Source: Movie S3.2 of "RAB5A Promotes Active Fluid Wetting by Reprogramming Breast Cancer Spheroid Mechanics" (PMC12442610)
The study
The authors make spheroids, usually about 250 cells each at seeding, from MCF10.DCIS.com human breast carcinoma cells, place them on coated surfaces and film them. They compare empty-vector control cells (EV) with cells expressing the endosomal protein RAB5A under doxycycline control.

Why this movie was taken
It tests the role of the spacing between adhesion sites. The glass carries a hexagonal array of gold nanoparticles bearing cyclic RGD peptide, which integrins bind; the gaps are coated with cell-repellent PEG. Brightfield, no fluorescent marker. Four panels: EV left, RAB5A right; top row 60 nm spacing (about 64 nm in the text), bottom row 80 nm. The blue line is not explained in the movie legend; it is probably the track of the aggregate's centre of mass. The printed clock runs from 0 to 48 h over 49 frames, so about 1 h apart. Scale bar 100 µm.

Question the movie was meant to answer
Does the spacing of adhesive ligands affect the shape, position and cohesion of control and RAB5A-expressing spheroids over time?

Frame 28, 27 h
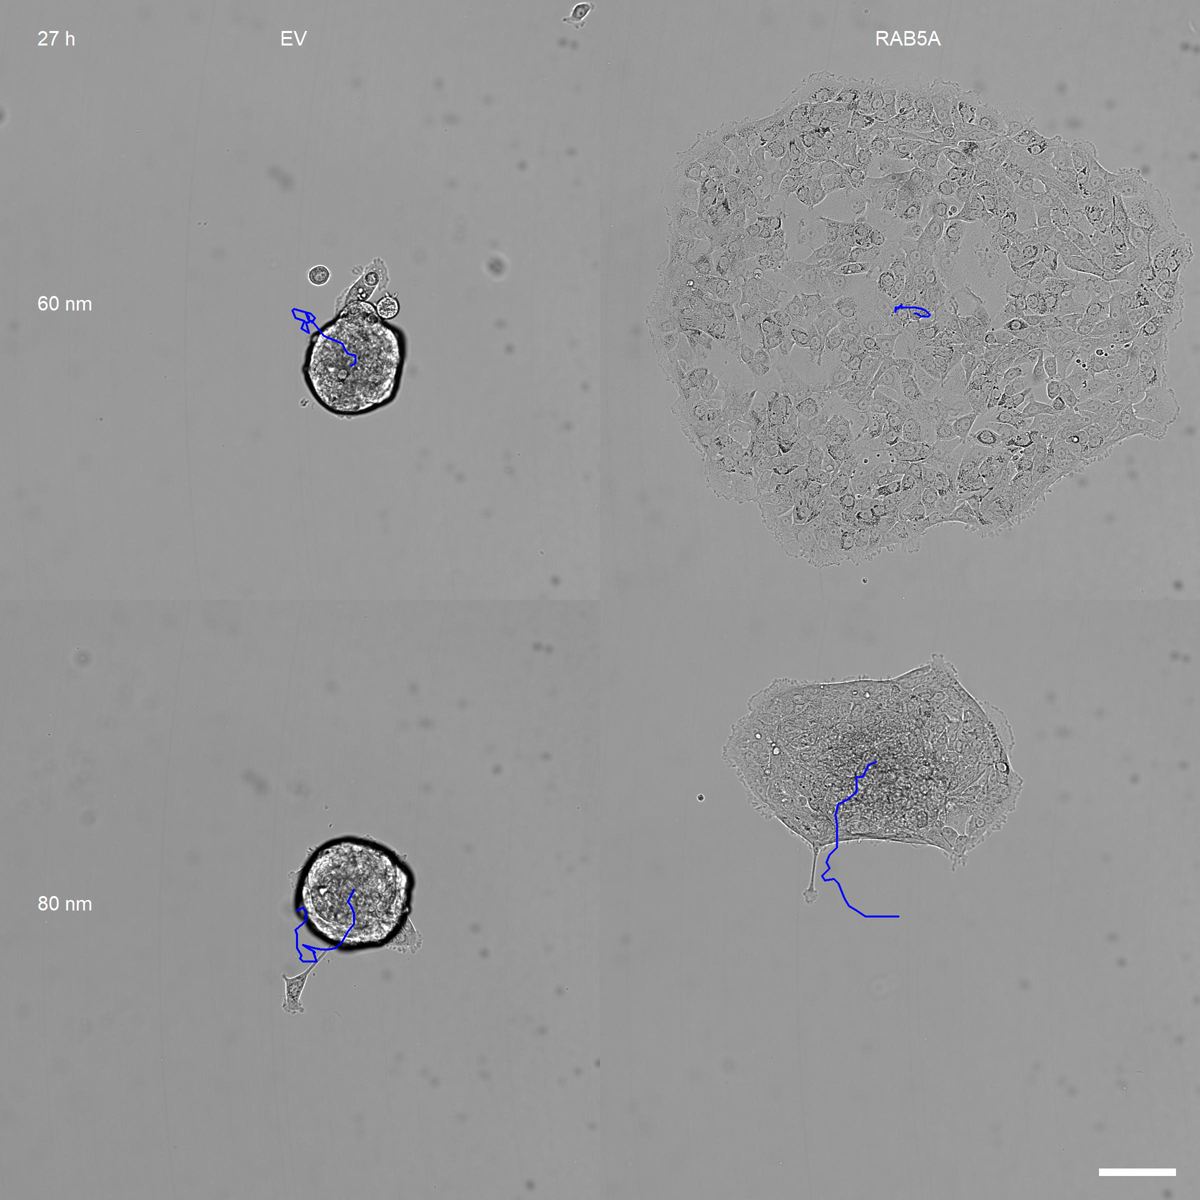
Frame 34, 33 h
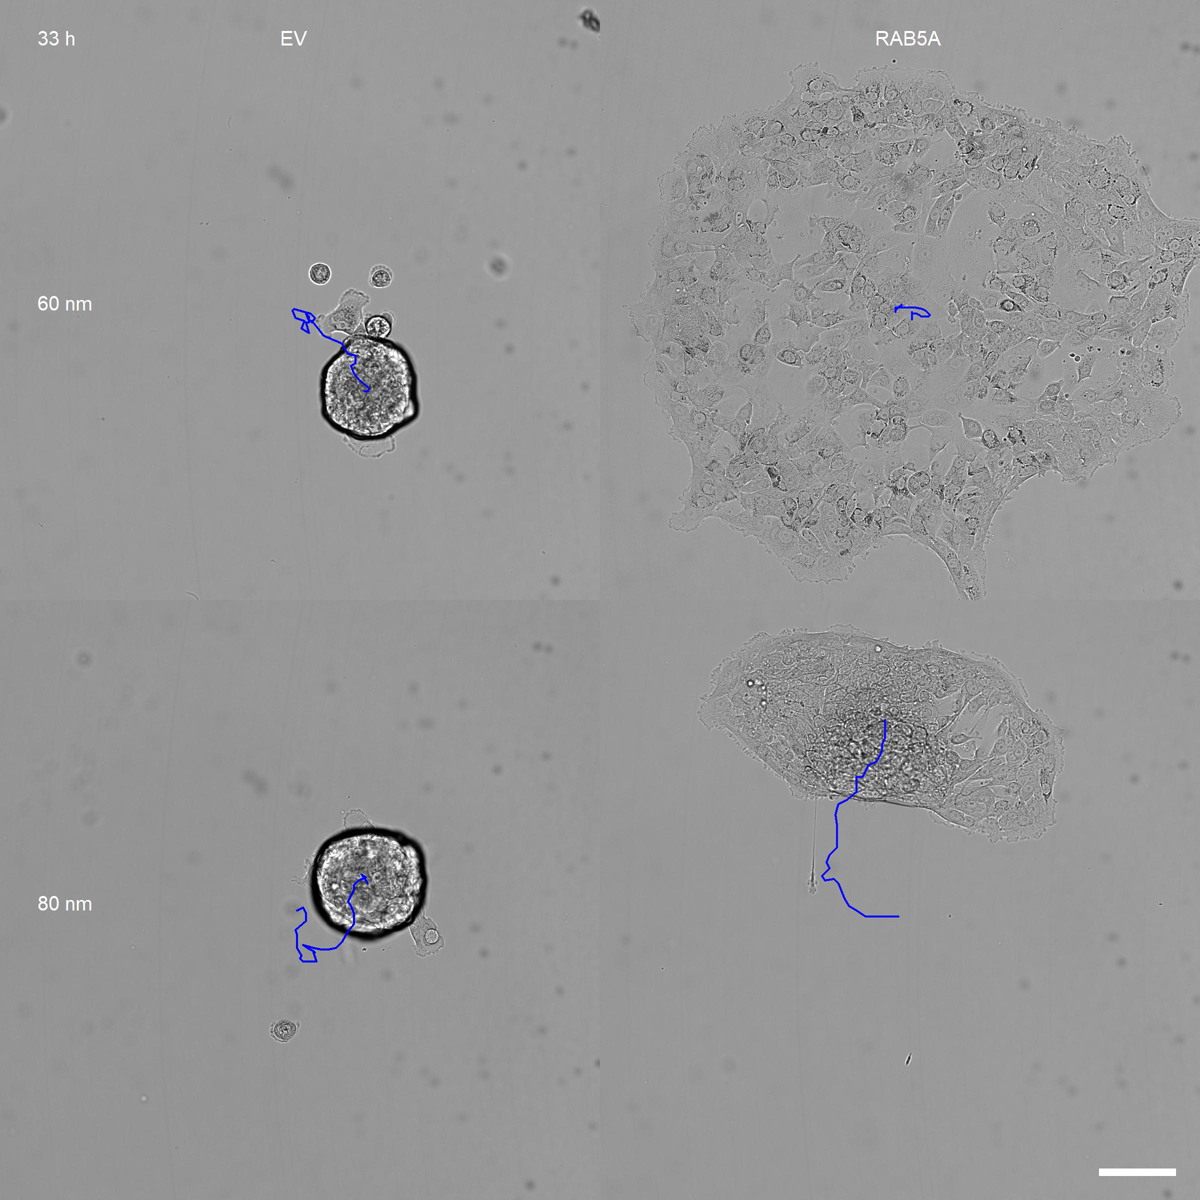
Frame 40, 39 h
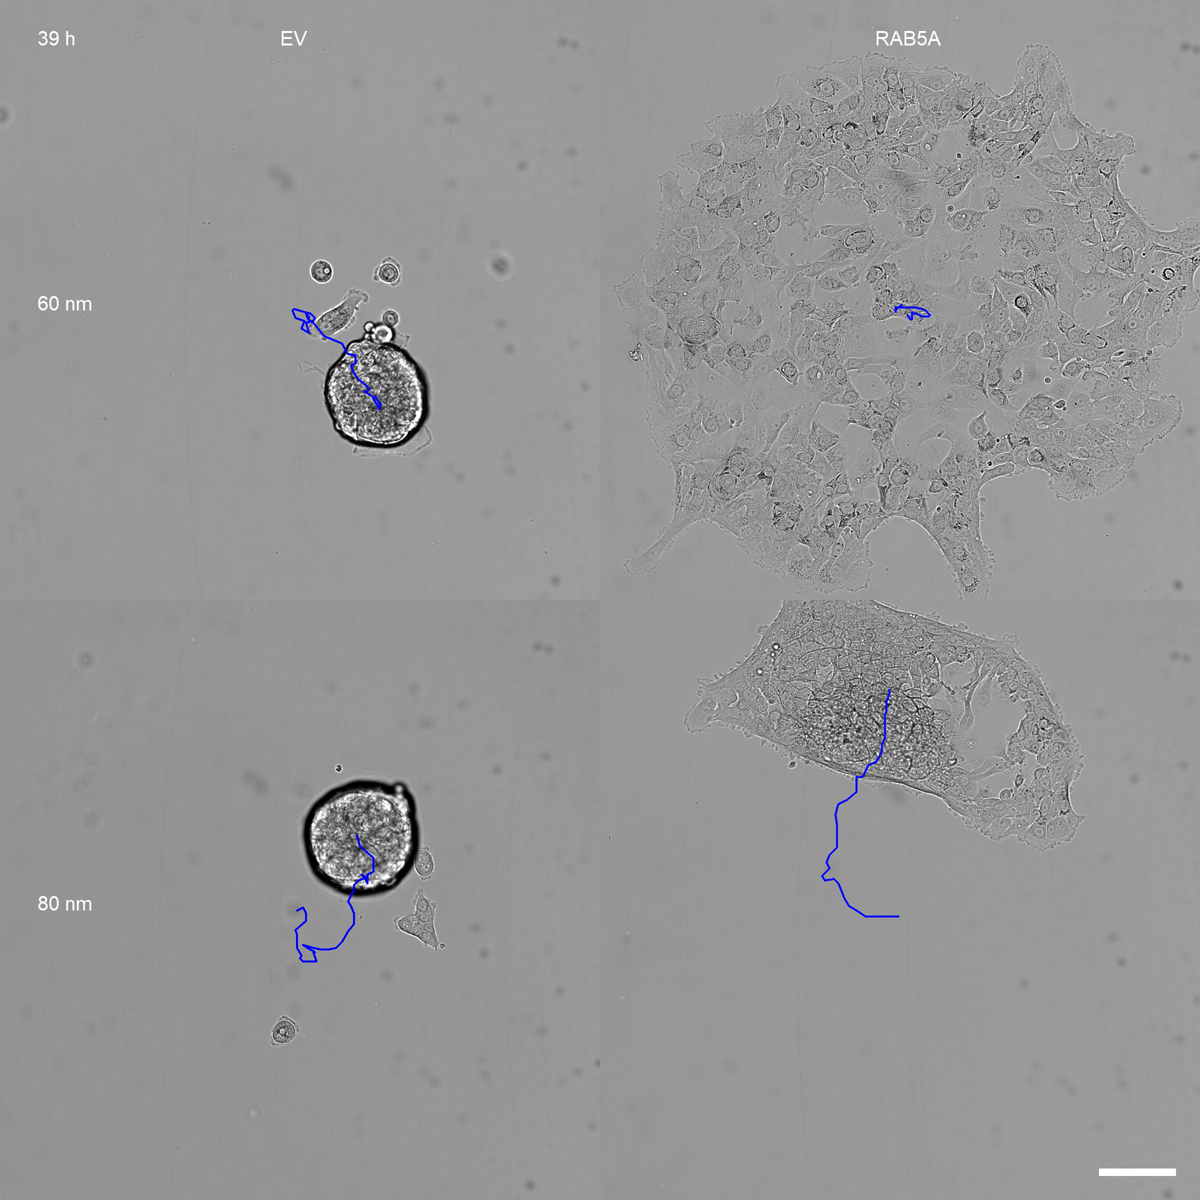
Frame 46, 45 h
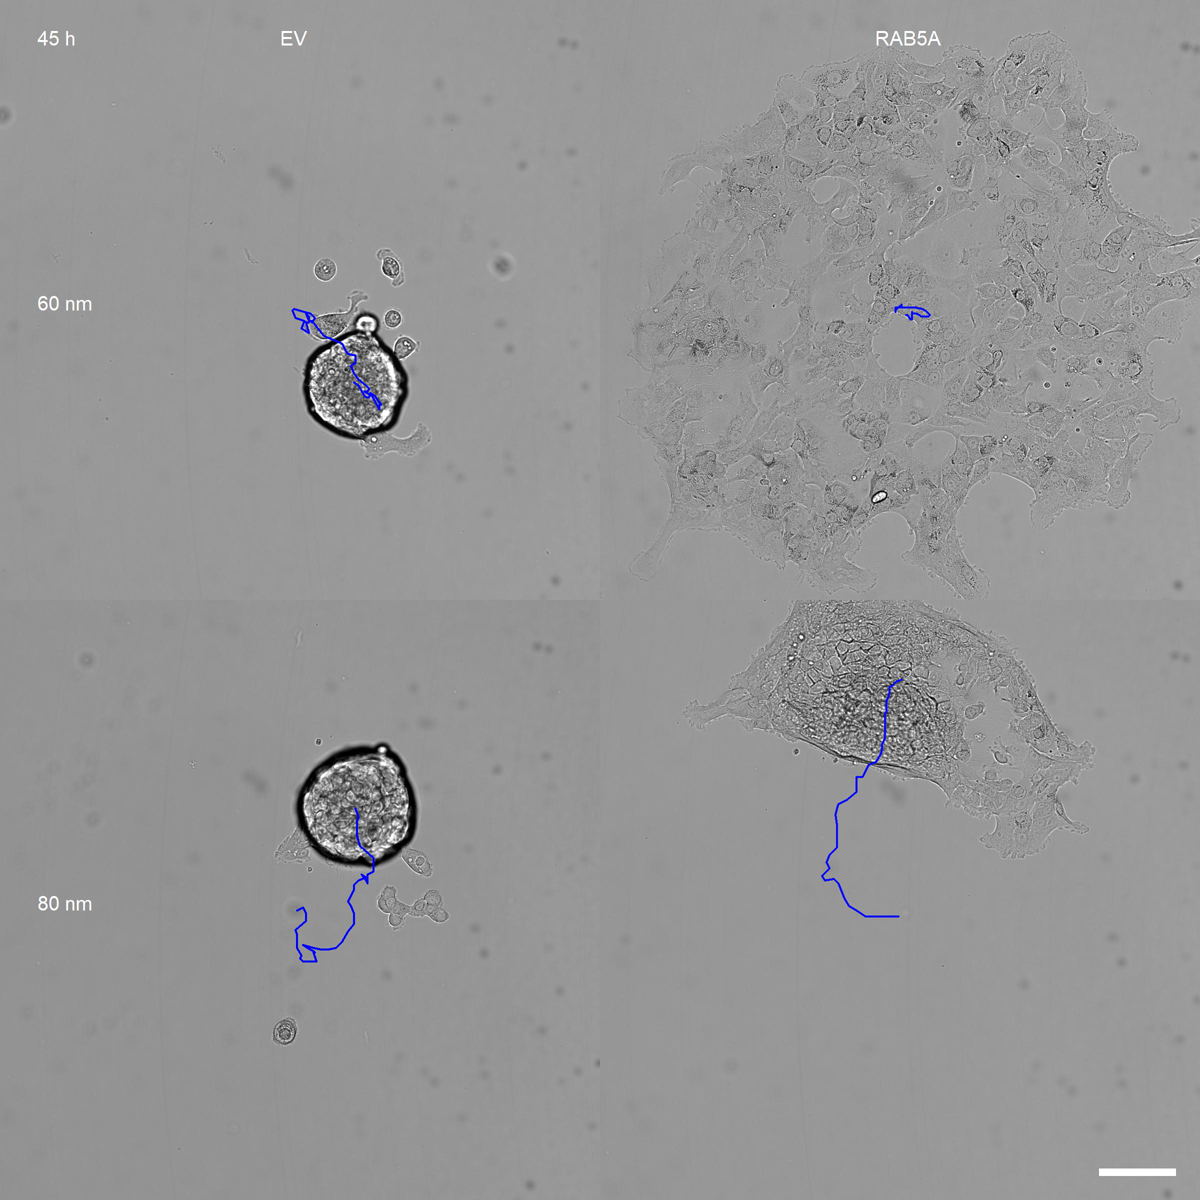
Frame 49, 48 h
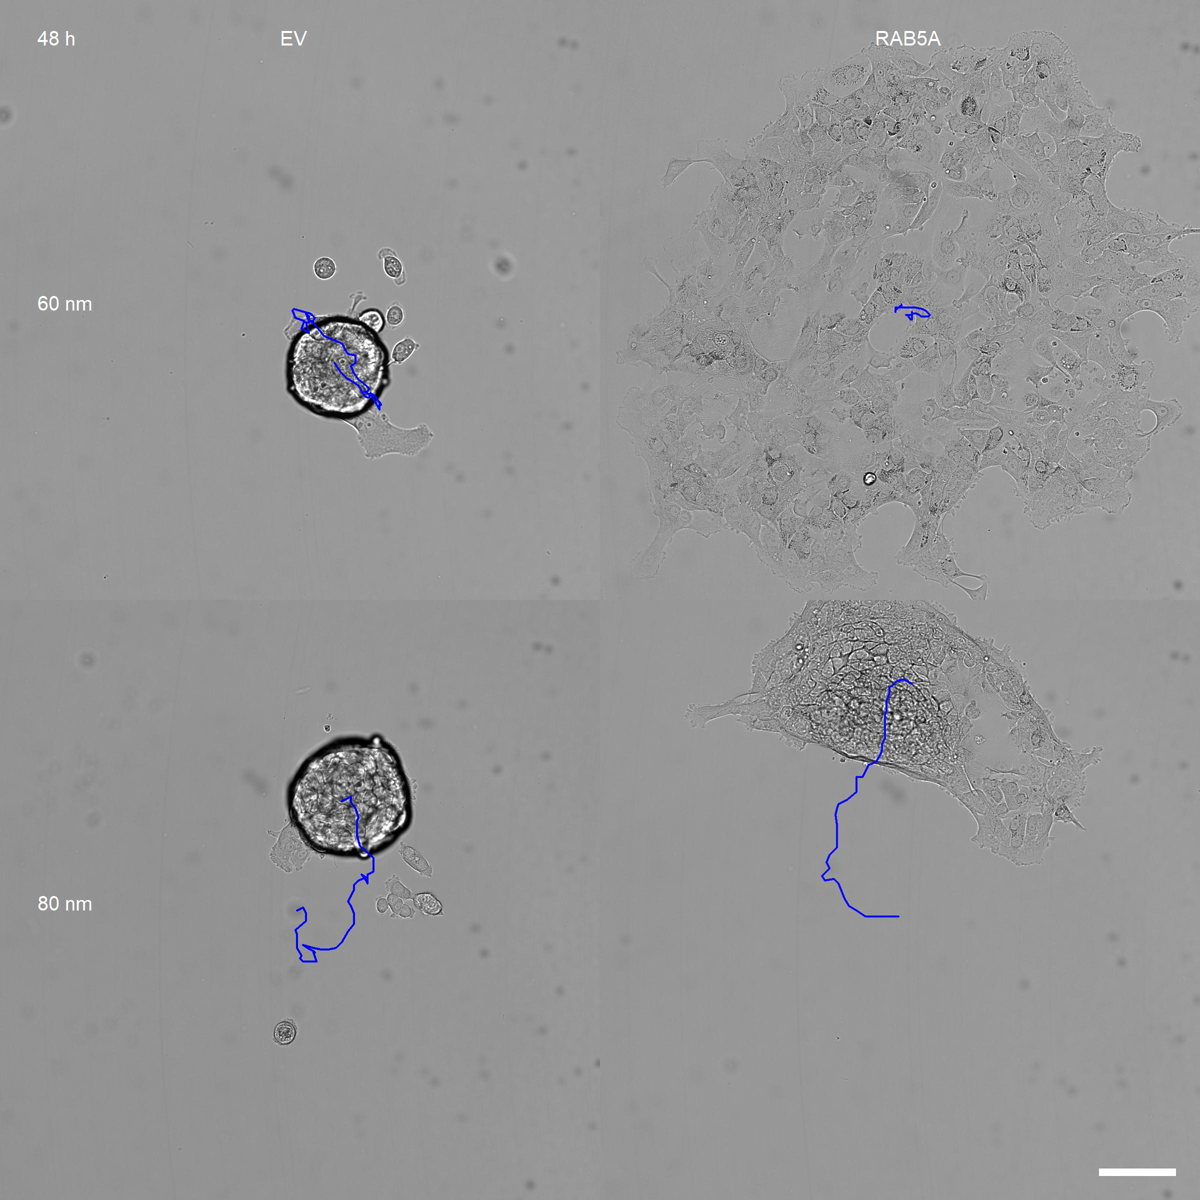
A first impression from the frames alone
Control cells freed from the spheroid often still fail to spread, so cohesion may not be the main brake. Seen: at 60 nm, two rounded cells beside the EV body stay rounded and nearly fixed in place for many hours. At 80 nm, the crawled-out cell rounds up by about 32 h and stays rounded, and the detached cluster remains a clump of small cells. These cells no longer have to overcome the cohesion of the large body, yet they do not spread as RAB5A cells do. Some EV cells do flatten, so the behaviour is mixed. Inference: the EV-RAB5A difference may lie partly in single-cell adhesion or protrusion. The notes lean on cohesion winning, and this weakens that reading.

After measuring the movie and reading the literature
Some freed control cells stay round, others spread
Of six single control cells counted free of their spheroids on widely spaced adhesion sites, about three were flat or carried clear lamellae and three stayed mostly round; why they differ, and whether RAB5A cells would behave otherwise when alone, is untested.

The test that matters is missing: no freed RAB5A single cell was found on these patterns, there is no continuous-cRGD control and no viability marker. The first reader's inference about single-cell adhesion is therefore untested, and freed cells cannot say whether cohesion restrains the body they left.

What is seen is mixed. Two EV spheroids, one per spacing, gave six single cells counted free by eye. Three were flat, polygonal or had clear lamellae; three were mostly round, and only one (cell A) had no lamella throughout. A stays at 727-902 µm² for 24 h and moves about 13 µm, but grows a vacuole and becomes bilobed. Cell B, also named as round, contracts at release and then forms two lamellae, reaching 1412 µm². The 80 nm cell contracts in the hour its tether disappears, partly re-extends, and keeps a fringe. Its centroid moves on until about frame 34 and then shows about 2 µm net movement in 15 h, with about 5 µm wander. The one cluster changes shape and loosens. Drift is negligible.

RAB5A cells at 60 nm average about 760 µm² in one counted window, no larger than the freed EV cells, but they are confluent.

Other movies suggest that EV cells can spread. On fibronectin and collagen many apparently free EV objects are elongated or fan shaped and about 2150-3300 µm². This is not clean: objects of about 1250-1720 µm² also occur, including on laminin; the same cell may recur; most releases were not watched; optics and ligand differ. Round EV cells appear in S1.1 and S2.3, so rounding is not unique to nanopatterns. Sparse ligand remains the most likely cause, at about even odds. RAB5A spreading is itself lower at 80 than at 60 nm in the one pair filmed.

The paper reports EV single cells detaching at 64 nm and cites ligand-dependent single-cell spreading. Figure 3 shows no freed-cell measure. It already credits integrins and adhesion turnover alongside softness. The nearest opened precedent is HeLa clusters losing contacts and adhesions on 57 nm cRGD arrays; fibroblasts show spacing-dependent protrusion and retraction.

Verdict: partly real, overstated, a small case of a known kind. The tether idea rests on one cell and the other tracked release goes against it. Dissociated EV and RAB5A cells on both spacings and on continuous cRGD, with a viability dye, would decide.

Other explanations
1. EV cells are weaker single-cell spreaders than RAB5A cells (first reader), about 25%. For: the paper reports higher alpha5beta1/alpha2beta1 and longer phosphopaxillin adhesions with RAB5A, measured in monolayers or spheroids on other surfaces. Against: nothing decisive; 0 freed RAB5A single cells were found, so it is untested, not refuted. RAB5A spreading is also reduced at 80 nm: 59,000 versus 347,000 µm² at frame 20, one spheroid each, loose outlines.
2. Sick, dying or atypical shed cells, about 15%. For: vacuole and bilobing in A, 1 of 3 tracked cells. Against: B and the cluster protrude and change shape. No viability test.
3. Local pattern defects, about 10%. For: A and the 80 nm cell stay at one site. Against: neighbouring cells differ, though the lattice under each cell is not visible.
Cohesion: a freed cell does not test whether cohesion restrains the body it left. The finding neither supports nor weakens that reading.

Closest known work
Nearest opened: PMC3954836 (passages). HeLa clusters on 57 nm cRGD gold arrays lose contacts and become disconnected, with few stress fibres and faint vinculin. Same surface type and scattering; differs in cells, planar clusters and spacing.
PMC12442610 (source, opened): same release of EV cells at 64 nm; no freed-cell shapes.
PMC9755580 (opened, passages): fibroblasts on 50/80/100 nm stripes; repeated protrusion and retraction at wider spacing; cites stable adhesion below 73 nm.
PMC2612657 (search opening only): adhesion falls sharply above 60 nm RGD spacing.
PMC1831685: could not be opened. PMC11908352: search opening only, IRSp53 and wetting in the same cell line.
Left as new: only the mixed shapes of six freed DCIS control cells, with release at 80 nm also seen.

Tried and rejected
The first mask inflated outlines and was replaced by a tighter one. The elongated 60 nm cell merged with the blue track, so its area is unused. The small 60 nm cell was segmented in one frame only (611 µm², frame 37). Brightness profiles of A did not give height, so sphere versus low disc is unresolved. Fixed objects in S2.1 (357,70) and S2.2 (195,549; 356,536) were excluded as probable debris or rings, a judgement by eye. Nuclei were counted in one window. No freed RAB5A single cell suitable as a control was found. The first version of this report gave too small a wander for the 80 nm cell, left out smaller objects on other matrices, and called rounding absent there; these are corrected.

